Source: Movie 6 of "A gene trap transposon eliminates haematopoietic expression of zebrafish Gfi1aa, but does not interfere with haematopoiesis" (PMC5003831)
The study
The authors use a GFP gene trap inserted in intron 1 of gfi1aa, which encodes a transcriptional repressor, to follow gfi1aa promoter activity in live zebrafish and study blood formation.

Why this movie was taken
It is part of the description of where GFP is found as the animal develops. After a title card there are two parts. (A) Confocal timelapse from 48 hours post fertilization of a qmc551;flk1:tdTom embryo in 1% agarose: single 2.0 µm optical slices through the caudal haematopoietic tissue, a larval blood-forming site in the tail. GFP reports gfi1aa promoter activity; tdTom marks endothelial cells. Anterior left, dorsal up. A yellow circle marks one cell chosen by the authors. Frame interval not stated for this part. (B) Head of an anaesthetised qmc551 fish at 6 days, facing right, GFP only, under a fluorescence dissection microscope. From minute 5, pictures were taken by hand every 3 min and shifted and rotated to correct drift; the clock is printed. No scale is given.

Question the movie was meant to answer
Where are the GFP-labelled cells in the tail and head, and how do they behave over time, including relative to endothelial cells in the tail?

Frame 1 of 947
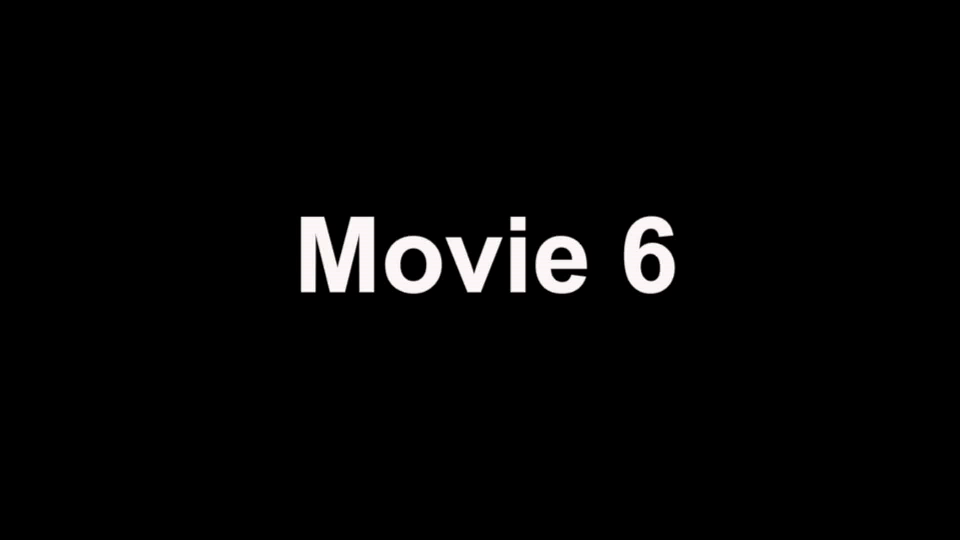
The system is the blood-forming tissue of a young zebrafish and the vessels that house it. In other work, haematopoietic stem cells bud from the floor of the dorsal aorta from roughly 30 hours, enter the circulation, and by about 48 hours lodge in the caudal haematopoietic tissue, a venous plexus between the caudal artery and vein. There, endothelial and stromal cells hold them in small pockets where they divide and differentiate, before descendants seed the thymus and kidney. Gfi1-family repressors help blood cells leave the endothelial programme and shape later lineage choices, so gfi1aa activity could mark stem and progenitor cells, myeloid cells, or leftover primitive red cells.

In this line, GFP reports the gfi1aa promoter, though a stable protein can persist after the promoter goes quiet. With tdTom in endothelium, the tail sequence can test whether GFP cells flow past, stick to vessel walls, or crawl outside them; a cell lost from a 2 µm slice may simply have moved in depth. The 6-day head sequence asks where labelled cells sit later, with the thymus and sensory or neural cells as plausible sites, and whether any of them move.

This opening frame is only a title card, so it shows no tissue and says nothing yet about the system's state.

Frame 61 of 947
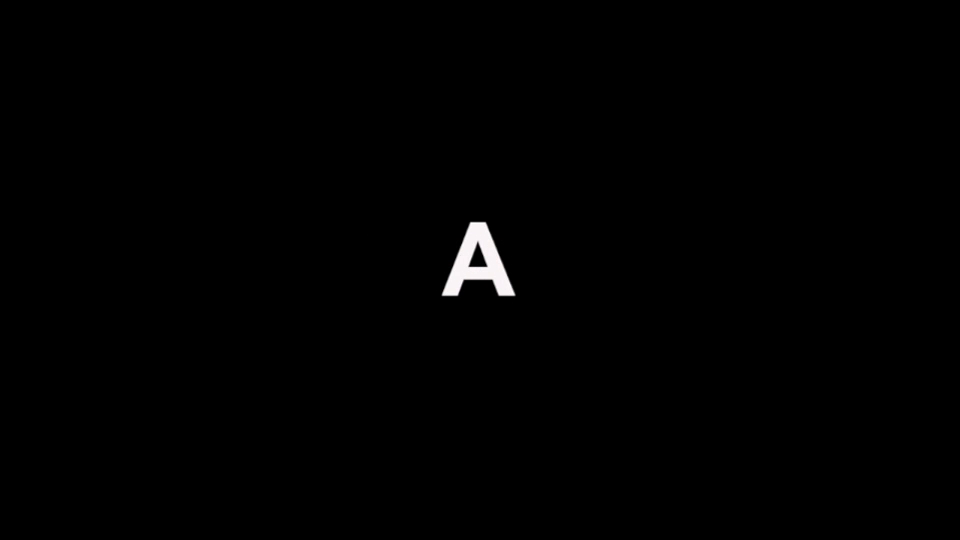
The tail's blood-forming tissue has still not come into view: the movie has only moved from its title to the "A" card that introduces the 48-hour caudal haematopoietic tissue sequence. No cell, vessel or reporter signal has been shown, so nothing can yet be said about gfi1aa promoter activity or cell behaviour.

When the tissue appears, the contact each GFP cell makes with tdTom endothelium will be the useful evidence. A cell carried by blood should cross the lumen too fast to follow from frame to frame, a lodged progenitor should stay against or between endothelial cells, and a migrating myeloid cell should change shape and travel through tissue independently of flow. A cell carrying both GFP and tdTom would be harder to read, since it could be endothelial or a recently emerged blood cell that still holds tdTom protein.

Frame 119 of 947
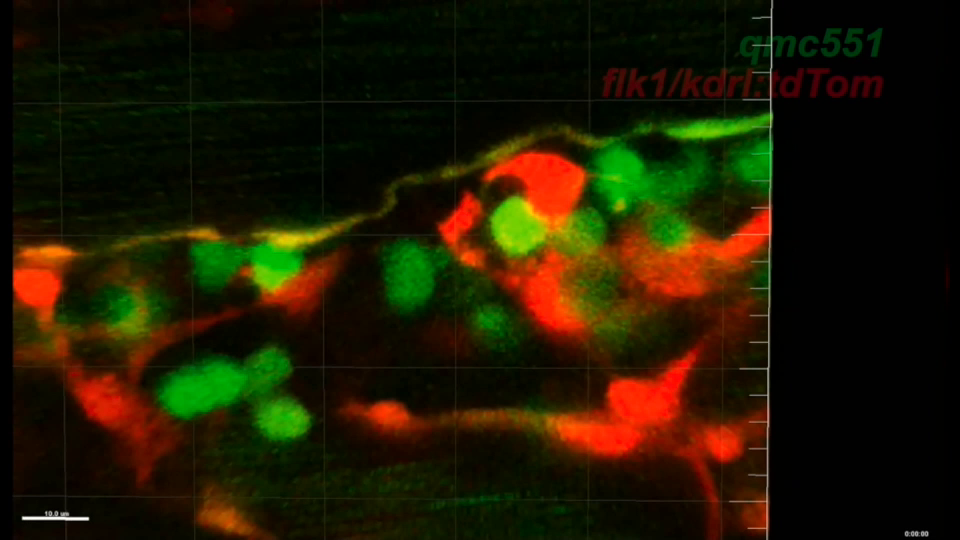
The caudal haematopoietic tissue comes into view with many gfi1aa-reporter cells packed among tdTom-positive endothelial cells. Most are rounded and about 7–9 µm across by the scale bar, which fits blood cells or progenitors rather than spread, crawling macrophages, but shape alone cannot fix their lineage. Several press against endothelium, and one bright cell sits in a cup formed by endothelial cells, much like the pockets described around stem cells in this tissue. Whether it is held there needs time to show, since this is only the clock's zero point.

GFP brightness varies widely, from differences in promoter activity, retained protein or depth relative to the slice. The cupped cell also appears to carry some tdTom, perhaps inherited from endothelium, although overlap with its neighbours could mimic this. A thin, wavy dorsal lining carries both markers along much of its length, with GFP dominating at its posterior end. It looks like the double-positive aortic floor in the trunk of this line and lies beneath a space crossed by faint streaks, as fast-moving blood would leave, so it is probably the floor of the caudal artery. Some of its flat endothelial cells therefore probably have, or recently had, gfi1aa promoter activity.

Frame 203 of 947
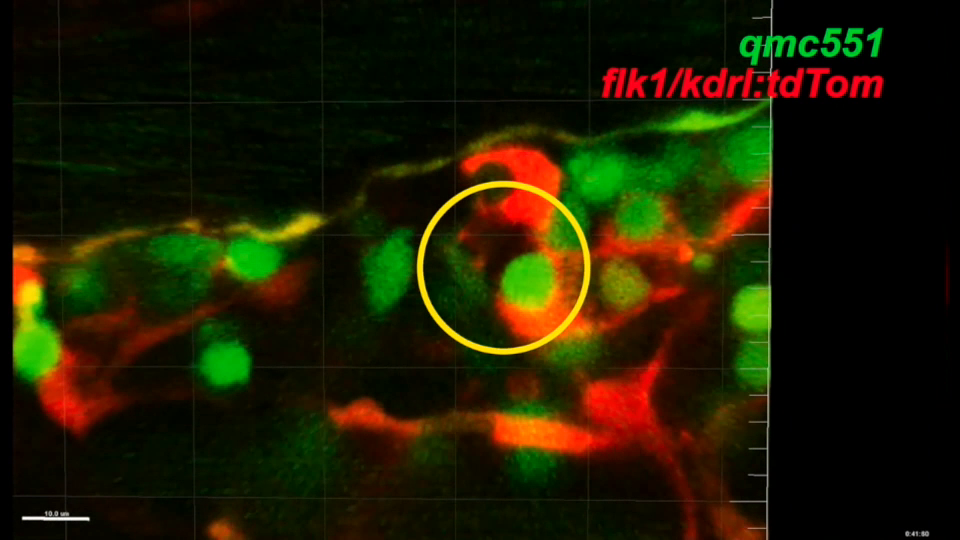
The circled gfi1aa-reporter cell now looks lodged against endothelium rather than carried by blood. Over about 42 minutes by the clock, it slides roughly 8 µm ventrally, mostly in the first half, then stays nestled in a curved tdTom-positive wall. It is mostly round and only briefly oval, so adhesion and shifting endothelial contacts probably move it more than vigorous crawling, though small protrusions could lie outside the slice.

The endothelium changes too: the bright wall curves more closely beneath the cell, and thin strands form a pocket around a dimmer neighbour. In other work, endothelial cells wrap around arriving stem cells in this way, but that behaviour alone does not prove this cell is one.

Other reporter cells differ. One near the dorsal lining barely moves, while the loose ventral cluster rearranges and loses members from the plane, by migration or movement in depth. The circled cell's tdTom tint falls only slightly over the first half hour and then holds, while many equally bright reporter cells show little or none. Inherited tdTom stays possible, but the cell never leaves the wall, so overlap with endothelium in depth is not excluded.

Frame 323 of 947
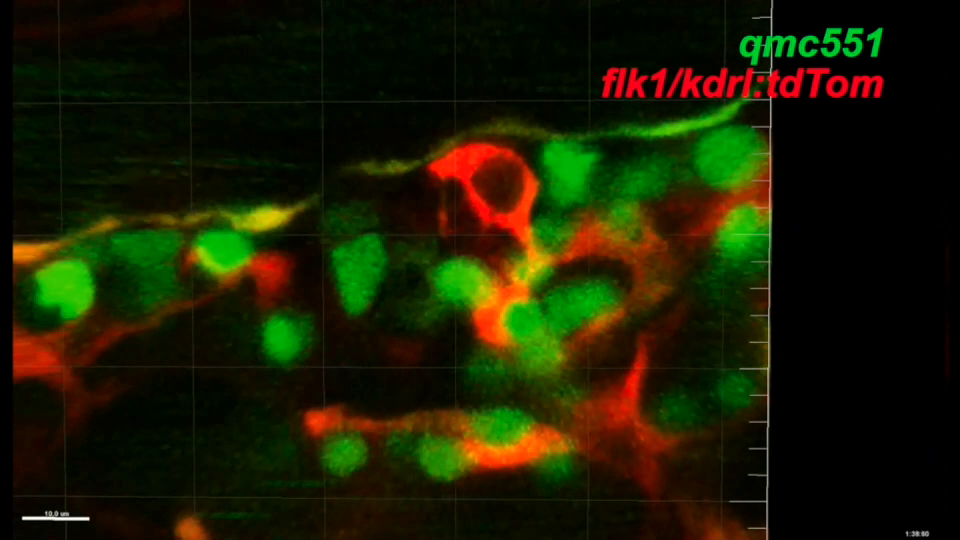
The circled reporter cell's lodging now looks stable but reversible. Allowing for a slight anterior drift of the whole tissue, it stays against its endothelial cup until about 1:23 on the clock, then is no longer distinct in the slice at 1:26. A similar bright cell sits just anterior to the endothelium at about 1:38; it could be the same cell returning from another depth, but the gap and its weaker tdTom tint make this uncertain.

Behind the cup, other gfi1aa-reporter cells gather one after another into a tight row, some elongating within a space bordered by tdTom endothelium. Arrival through the tissue or from another depth fits better than division, since no cell is seen pinching in two. Loose ventral cells turn over quickly, while one near the dorsal lining stays put.

The hooked endothelial cell thickens; a small dark spot then appears inside it at about 1:17 and widens by 1:38 into a space about 7 µm wide without GFP, leaving the cell as a ring. This could be a remodelling lumen or an unlabelled cell. The niche and its occupants are therefore both mobile.

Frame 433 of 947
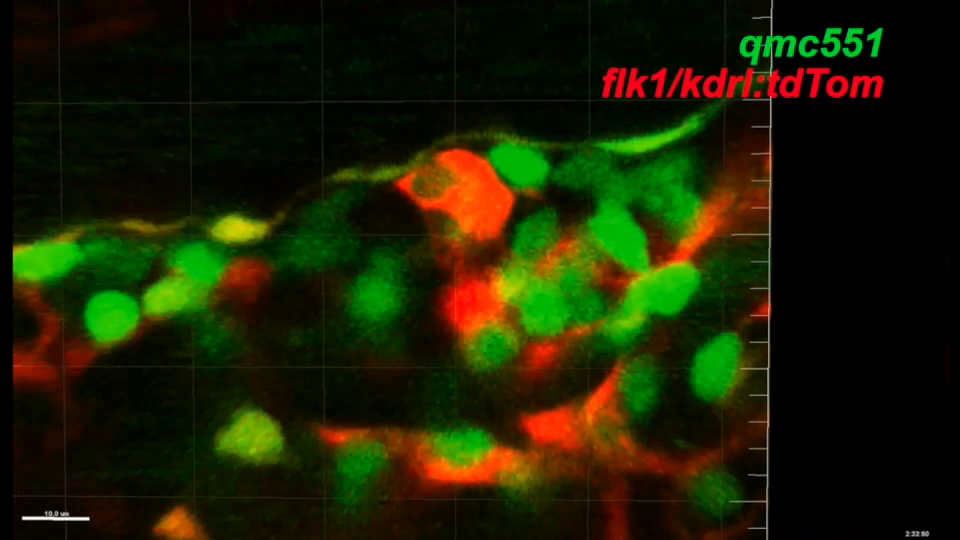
The niche keeps reorganising, with some gfi1aa-reporter cells holding their places while others pass through. The bright cell against the anterior face of the cupping endothelium, a candidate for the circled cell, stays from 1:38 to about 2:26 and is lost from the slice by 2:29. Its tdTom tint rises as it presses on the wall and fades as it shifts away, so overlap explains at least part of such tints. A small round cell stays tucked into the cup's ventral end, and the cell near the dorsal lining also remains once anterior drift is allowed for. Beside the cup, reporter cells keep crowding together, while a bright cell dorsal to them elongates and rounds repeatedly, which suggests active crawling between endothelial cells. No clear division is visible.

The ring-shaped endothelial cell persists for roughly half an hour, smaller openings appear beside its cavity, and the original cavity then closes, leaving a compact cell with only a dim patch. Closure, departure of an unlabelled occupant, or tilting could explain this.

Ventrally, a short file of cells lines up beneath a vessel at about 1:56, then is soon gone from the slice. From about 2:20 an irregular cell showing both signals moves anteriorly along that vessel in uneven steps, about 40 µm in 12 min if it is the same cell at 2:32. That fits a crawling macrophage better than a fixed pigment cell.

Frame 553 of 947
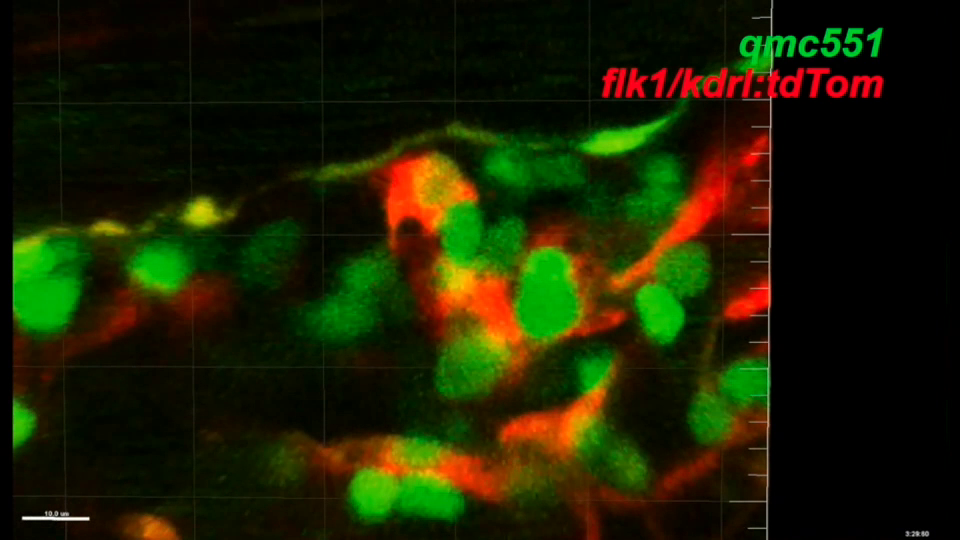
The niche loosens as reporter cells pass through it and the endothelial framework stays largely in place. Between about 2:32 and 3:29, reporter cells beside the cup first line up in a tight row, near 2:55, then thin to a few separate cells. A bright cell occupies the space between endothelial branches; if it is the same cell from about 3:11, it goes from rounded to spindle-shaped at 3:20 and back to rounded at 3:23, which fits a cell squeezing between endothelial contacts. At 3:26 a second, dimmer reporter cell overlaps its ventral side, so the pear shape about 14 µm long at 3:29 is most simply two overlapping cells, not one preparing to divide.

Reporter signal remains at the cup's ventral end, consistent with a lodged cell. Ventrally, two reporter cells touch, one is lost from the slice, then a pair reappears, so pairing alone does not show division.

In the former ring cell, the original cavity stays closed, while one of the smaller openings at its ventral end persists as a GFP-free hollow a few micrometres wide. A dim reporter disc overlaps the cell at changing positions, lately on its posterior side, perhaps a cell being wrapped. The loose two-signal ventral cell is gone from the slice one 3-min picture after 2:32, by moving on or by leaving the plane.

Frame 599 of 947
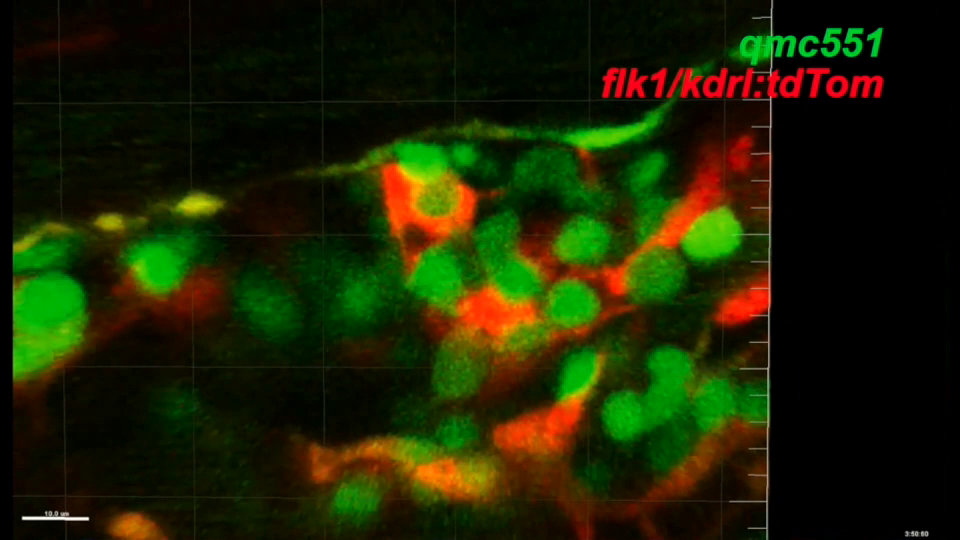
The niche refills with gfi1aa-reporter cells between about 3:29 and 3:50, while a few stay lodged. The pear-shaped body separates into a bright wedge and a dimmer neighbour, as two overlapping cells should. The bright cell then stretches and rounds between endothelial branches, consistent with active crawling. It looks bilobed at 3:41 but single again at 3:44, and by 3:47 two similarly bright cells lie there. That could follow a division, but no cleavage furrow is seen and the second cell could have entered the slice.

Posteriorly, single and then elongated cells appear at successive positions between the endothelial strands and the ventral space, where several cluster by 3:50, which suggests ventral migration. A dim cell beside the strand and one tapered against the ventral endothelial branch hold their places, as adhesion would predict.

The former ring cell now encircles a 6 µm GFP-positive disc beside its unlabelled hollow. This supports wrapping of a reporter cell, although an endothelial nucleus filled with GFP and low in tdTom would look similar.

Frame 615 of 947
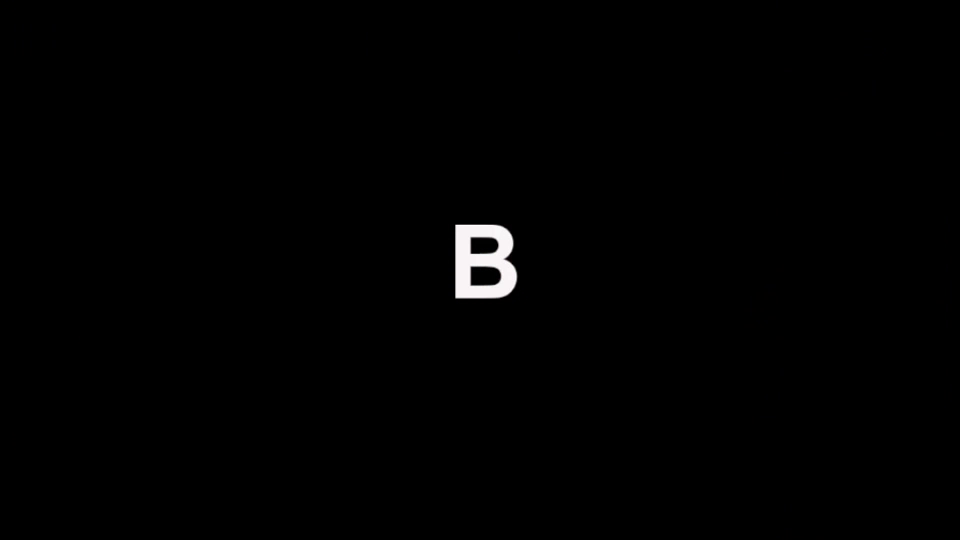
Before the tail sequence closes, the niche shows both of its behaviours again: loose reporter cells turn over within minutes while attached ones stay. The ventral cluster seen at 3:50 largely leaves the slice in a single time step, so it was a brief gathering rather than a settled group. An elongated cell or pair then appears beside the posterior endothelial strand, but the gap is too large to link it to that cluster.

The tapered cell stays against its endothelial branch and the dim cell beside the strand also holds, consistent with adhesion. Between the branches, one bright cell remains round while its dorsal neighbour lengthens, then becomes dimmer and irregular, probably by crawling or tilting out of plane.

A bright reporter cell widens to about 10 µm as a cap between the former ring cell and the dorsal lining, either spreading along the endothelium or entering the slice. Beneath it, the disc inside the former ring cell loses its sharp outline, leaving wrapping unproven. No division is evident in these last steps. The "B" card now introduces the 6-day head, with no tissue visible yet.

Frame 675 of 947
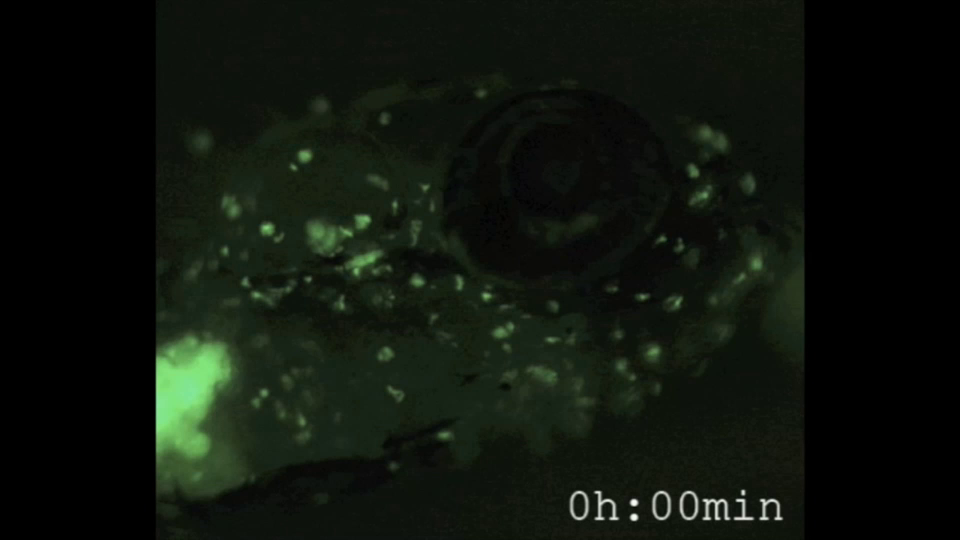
By 6 days, gfi1aa reporter activity marks many separate cells throughout the head, probably of more than one kind. Around the eye, jaw and gill region, small cells are rounded, elongated or irregular. Their scatter fits leukocytes that have left blood-forming sites and spread through tissue, with neutrophils or macrophages as candidates, but only movement in later frames can test this.

Other signals look like compact groups, including a large rounded one below the ear and similar patches around the snout. Neuromasts or inner-ear sensory patches could explain some of these, since hair cells express Gfi1-family factors in other work; the group below the ear could also be thymus. Sensory groups should stay fixed while leukocytes move past.

The intense posterior-ventral mass is probably mostly autofluorescent yolk remnant or gut, so its brightness should not be read as promoter activity. The eye's pigment, and melanophores elsewhere, can hide labelled cells. This is the clock's zero point, so no behaviour is shown yet.

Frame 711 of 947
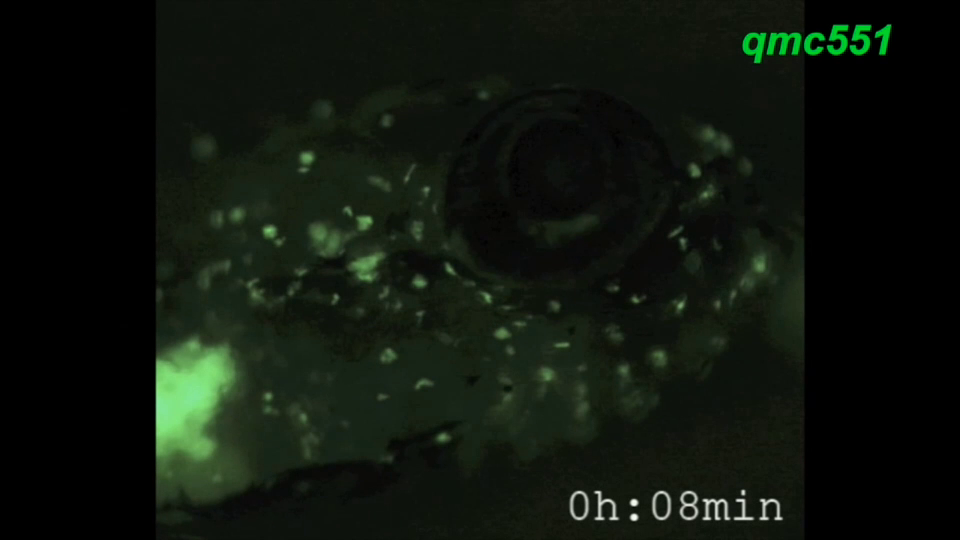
The gfi1aa-reporter cells now separate by behaviour: small elongated or irregular ones move and reshape within minutes, while the compact groups stay in place. Ventrally, in the gill-jaw region, one irregular body resolves by 5 min into a bright elongated cell and a smaller one behind it. By 8 min they are farther apart and the bright cell has curved. Two touching cells crawling apart would explain this more simply than division, as no furrow is seen. Slender cells also appear or shift behind and in front of the eye.

If the eye is about 300 µm wide, the bright cell moves roughly 5 µm per minute, a plausible speed for a crawling leukocyte. Neutrophils or macrophages remain likely, supporting my earlier suggestion.

A multi-lobed spot dorsal to the separating pair, the large group below the ear and several snout spots barely move. That fits sensory patches such as neuromasts for some of them, although thymus would also stay fixed. With minutes between pictures, some cell identities are uncertain.

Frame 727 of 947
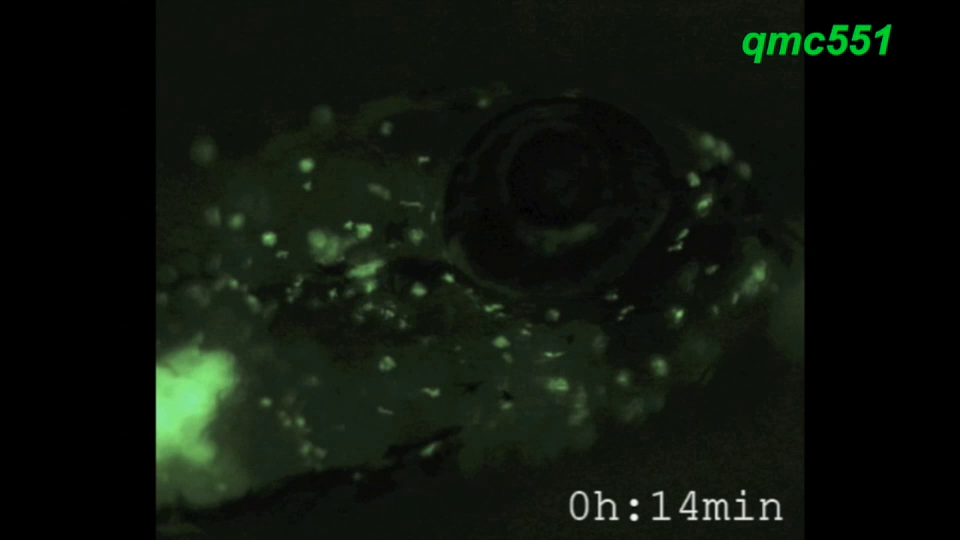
The gfi1aa-reporter cells keep crawling over these two 3-min steps, but at different speeds. Allowing for a slight ventral shift of the whole head, the bright cell of the separating pair straightens and advances only about 12 µm in 6 min under the same eye-size assumption. That is near 2 µm per minute, slower than before, and the stop-and-go pace fits a leukocyte patrolling tissue. Behind the eye, slender cells change position and angle, and by 14 min one is a thin thread, probably a cell stretched through a narrow space.

Just in front of the yolk mass, a ventral group looks different in each picture: a string, then short streaks, then separate spots. This is near the heart, so beating or blood flow could carry these cells, and their movement should not be read as crawling. Below the ear, small gill-region spots also change, perhaps through migration, breathing movements or focus.

The group below the ear, the multi-lobed spot and most snout patches again stay fixed, consistent with sensory organs or, below the ear, thymus.

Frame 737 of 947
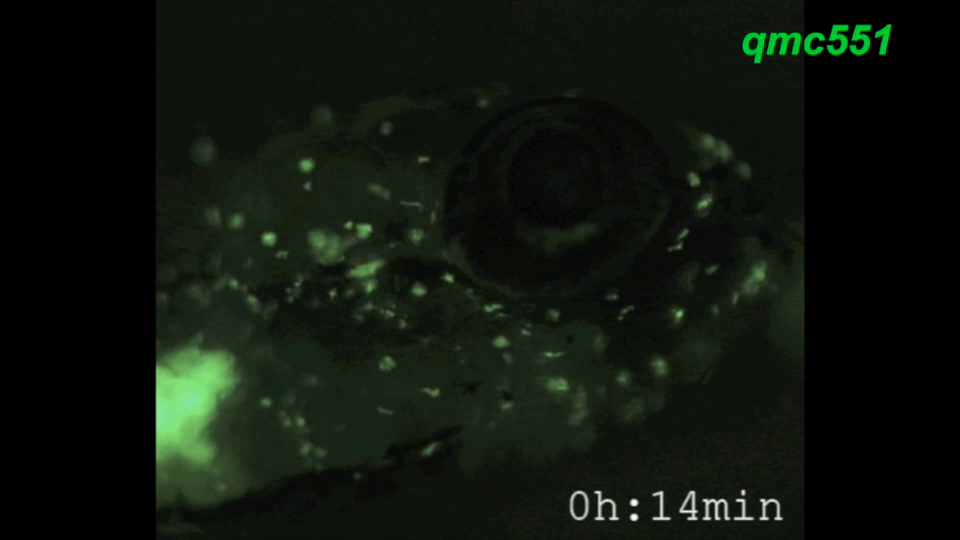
The gfi1aa-reporter cells show no new behaviour here, because the same 14-min picture is held and no biological time passes. The unchanged slender cells behind the eye and in the jaw have therefore not paused, and their stillness says nothing about how fast they crawl.

The held picture does help with the stationary groups. Under the same assumed eye width, the multi-lobed spot in the gill-jaw region is about 20 µm across and made of several small lobes packed together. That fits a cluster of hair cells in a neuromast better than a single crawling leukocyte, and agrees with its fixed position in earlier pictures, though no hair-cell marker confirms it. The larger group below the ear is blurred and roughly twice as wide, so it probably lies deeper; inner-ear sensory patch and thymus both remain possible.

